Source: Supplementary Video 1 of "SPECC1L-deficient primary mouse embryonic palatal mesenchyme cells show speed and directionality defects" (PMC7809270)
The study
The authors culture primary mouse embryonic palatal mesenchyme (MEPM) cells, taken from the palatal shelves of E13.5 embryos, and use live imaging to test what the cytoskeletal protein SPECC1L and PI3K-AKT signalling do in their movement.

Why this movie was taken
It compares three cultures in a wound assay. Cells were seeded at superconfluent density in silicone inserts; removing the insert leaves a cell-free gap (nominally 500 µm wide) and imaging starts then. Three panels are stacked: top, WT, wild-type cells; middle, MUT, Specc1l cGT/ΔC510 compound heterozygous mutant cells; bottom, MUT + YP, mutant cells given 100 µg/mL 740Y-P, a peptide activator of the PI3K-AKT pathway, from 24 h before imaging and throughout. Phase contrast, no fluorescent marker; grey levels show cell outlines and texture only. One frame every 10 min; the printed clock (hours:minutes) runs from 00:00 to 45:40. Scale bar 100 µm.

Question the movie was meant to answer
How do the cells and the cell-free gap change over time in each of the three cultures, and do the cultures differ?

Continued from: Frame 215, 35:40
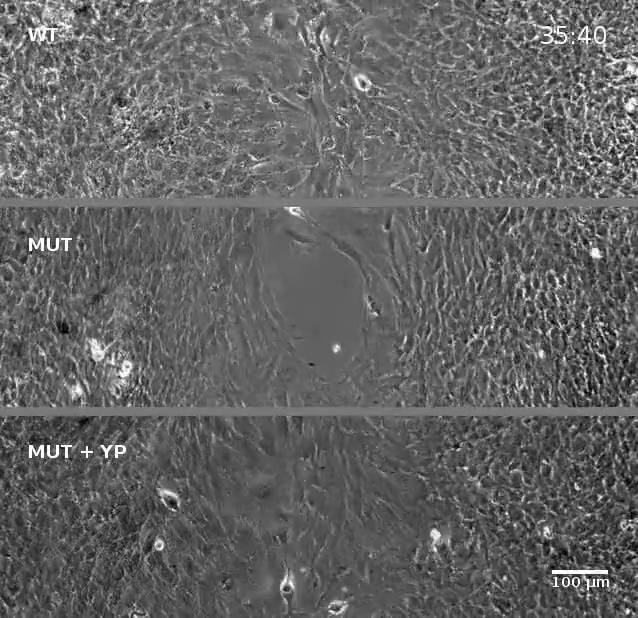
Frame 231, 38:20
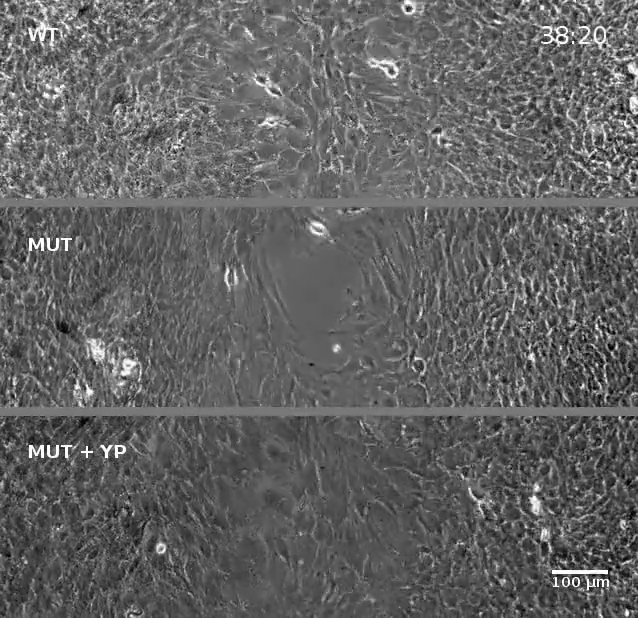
Untreated mutant cells keep closing the remaining space, narrowing mid-gap from about 160-165 to roughly 140 µm. Cells now turn inward more clearly at one lower margin: a rim cell that lay along the edge reorients across it by 36:30, and several tapered cells point into the space by 38:20. Inward turning has therefore resumed there, while the opposite rim still carries long, edge-parallel cells. Near the turning cells, one cell rounds at 36:50 and is a tight doublet at 37:10, and a neighbour follows with a doublet at 37:30; both have flattened by 37:50, so these are very likely divisions. A bright parallel pair behind the opposite rim at 38:20 also suggests division, so proliferation adds cells around the space, although crawling probably drives most closure.

The closed cultures keep cycling and remodelling. In the treated mutant, one rounded midline cell becomes a parallel pair by 36:10 and respreads by 36:30, and another does much the same from 37:00, making mitosis likely. Wild-type cells show two bright doublets near the midline at 38:20, consistent with division; the dense cord has loosened into separate slender cells, so that bundling was temporary.

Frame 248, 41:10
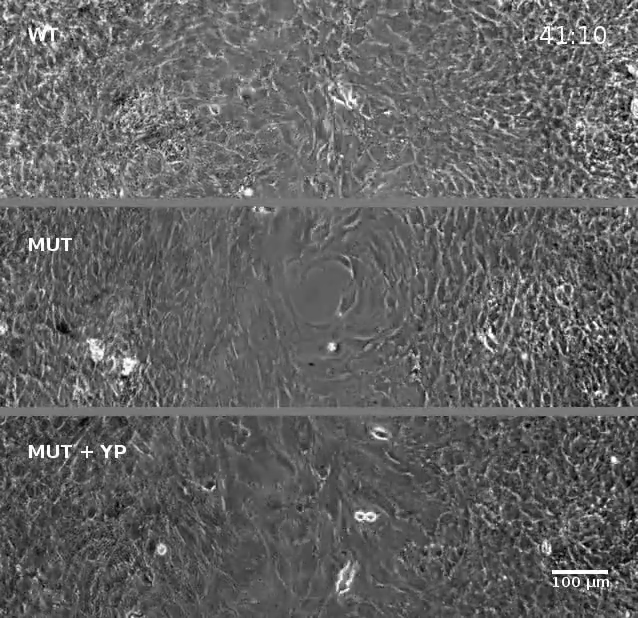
Untreated mutant cells are rounding off the remaining space as they close it: it shrinks from an elongated opening about 140 µm wide and over 200 µm long to a nearly circular one roughly 110 µm across. Most of the gain comes at the two ends, where cells spread in as thin, flat margins between 39:40 and 40:40. The cells now wrap the rim in concentric arcs, and by 40:40 one lies along it as a curved crescent. The inward turning I described at the lower margin was therefore temporary, because the cells there have swung back along the edge. A circular rim is what contractile tension shared between rim cells would produce, but mutual alignment of crawling cells could also explain it, and actin is not visible here. The bright pair behind the rim respreads by 38:50, supporting division, and a cell just outside the ring forms a doublet at 40:20, so cells are still being added there.

The closed cultures keep cycling. A treated mutant cell forms a tight doublet at 41:10, very likely late cytokinesis, with a parallel pair nearby. Wild-type doublets flatten by 38:50, and another bright pair comes and goes around 39:20.

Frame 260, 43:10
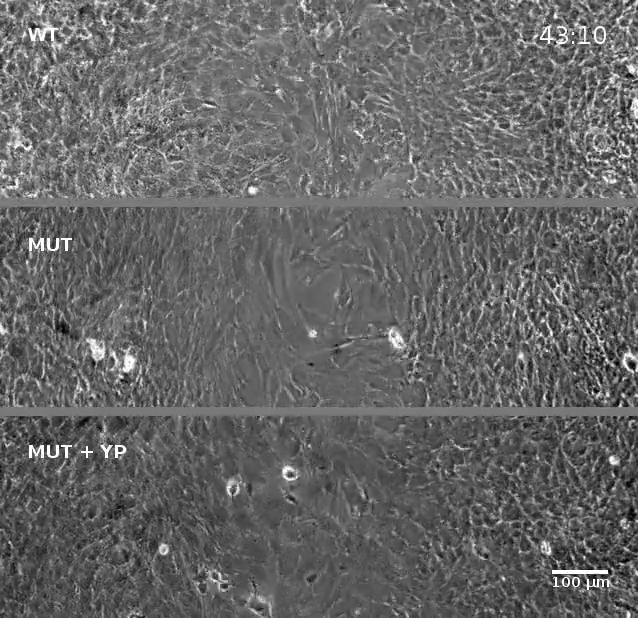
Untreated mutant cells are now covering the last of their wound, and the ring around it is breaking up. The crescent-shaped rim cell is no longer a clear arc by about 42:10-42:30, and by 43:10 cell processes lie within the former circle, leaving perhaps 60-80 µm of smooth, apparently open space; thin, flat margins make its limit uncertain. Cells are therefore crossing the rim, so crawling contributes here, although this does not exclude rim tension. Cells also divide around it: one at the upper rim rounds at 41:30-41:40 and is two-lobed by 41:50. Just outside, a cell extends a long process by 42:50, then contracts to a bright body still tethered by it, which is two-lobed at 43:10 and may also be dividing.

In the treated mutant, the tight doublet has flattened by 41:30, supporting cytokinesis. Another midline cell rounds at 41:30 and forms a doublet at 41:50, and more cells round and respread over the next hour, so division remains frequent after closure. In wild type, two cells round at 41:30, and by 41:50 slender pairs occupy those places, also consistent with division.

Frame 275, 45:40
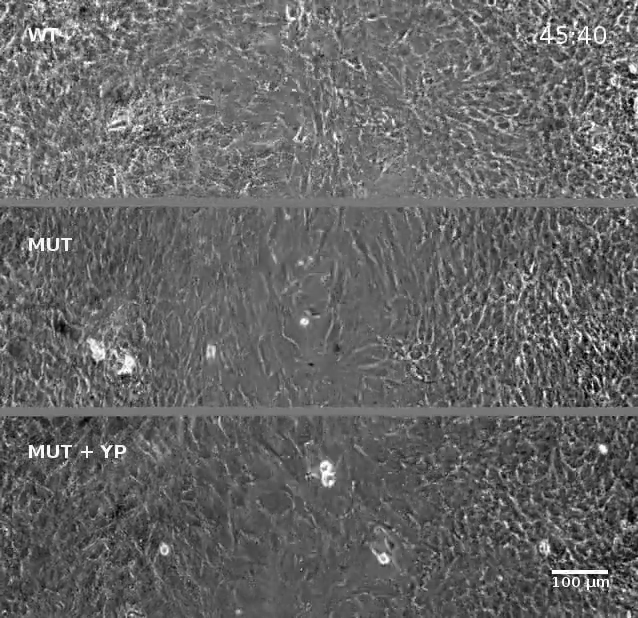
Untreated mutant cells have now all but closed their wound, more than 45 hours after release. Around the last space, cells straighten along the former gap and draw together, leaving at most a faintly outlined patch roughly 40-50 µm across that may already be covered by thin margins. The tethered cell is still two-lobed at 43:20 and has flattened by 43:40, so division is likelier than simple retraction, although the daughters are not followed. From 44:20 several slender processes there fan inward, so crawling probably helped finish closure.

The closed cultures keep cycling. A rounded treated mutant cell with a dark central band at 45:20 is a doublet at 45:40, almost certainly a division. Wild-type cells round briefly but stay joined.

Near closure thus came at about 20 hours in wild type, 26 in treated mutant and 45 in untreated mutant. This supports substantial PI3K-assisted rescue, but with one field each and no treated wild type, looser packing, added proliferation or a general migration boost could contribute.

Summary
Palatal mesenchyme cells close a gap by turning toward free space, protruding, gripping the substrate and drawing follower cells along. All three sheets first paused, with little movement by 01:00. Wild-type pioneers broke out between about 02:10 and 04:40. Polarity then spread to the rows behind, opposing cells overlapped mid-gap by 16:20, and the wound was nearly closed by 19:40. Treated mutant cells also turned outward from about 04:40, advanced as fans and spindle cells, and essentially closed by 26:20. Untreated mutant cells crept forward lying parallel to the edge, leaving about 250-260 µm at 19:40. They bridged one end of the gap by 28:30, then closed a rounded space from all sides, nearly finishing by 45:40. Rounded cells became doublets in all three cultures, including beside the untreated mutant rim, so slow closure does not mean arrested cycling. After closure, wild-type and treated mutant cells stopped advancing but kept rearranging and dividing. Actin, adhesions and AKT activity were not visible.

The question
The movie clearly answers how these three fields differ, but only partly answers why. From gaps of about 350-400 µm at 00:00, wild type nearly closed by 19:40, treated mutant by 26:20 and untreated mutant by 45:40. By 10:00 each border had advanced about 70-90 µm in wild type, 65-80 µm in treated mutant and 25-35 µm in untreated mutant, and 19:40 shows wild type bridged, treated mutant well advanced and untreated mutant wide open. Treatment therefore coincides with strong but incomplete recovery, despite the widest starting gap. With one field each, no treated wild type and no AKT readout, the movie cannot separate specific rescue from a general boost, looser packing or added proliferation.

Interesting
1. Untreated mutant cells lie parallel to the edge before migration begins and rarely turn outward. SPECC1L loss may impair reorientation more than spreading. One treated sheet began almost as edge-parallel, yet advanced about 80 µm by 10:00, so PI3K activation may free aligned cells to turn. I am confident of the pattern, less of its cause, because seeding or insert geometry could contribute. Test by matching density, varying insert shape, and tracking cell axis and Golgi position.

2. Mutant cells shape their last opening into a near-circle wrapped by concentric cells at 41:10, before processes cross it by 43:10. Shared rim tension or mutual alignment could do this; I am unsure which. Test with live actin and myosin imaging, laser cuts of the rim and myosin inhibition.

3. A leading wild-type cell rounds by 13:00, stays compact for about ten hours while neighbours close the gap around it, and fragments after 23:10. It probably lost its grip and died, whereas at least two cells that rounded beside it at 16:40-17:20 became doublets at 17:30. Running ahead of neighbours may cost a cell its adhesion, but one case cannot show that. Test with a caspase reporter, a nuclear marker and sparse membrane labelling, comparing isolated leaders with followers.

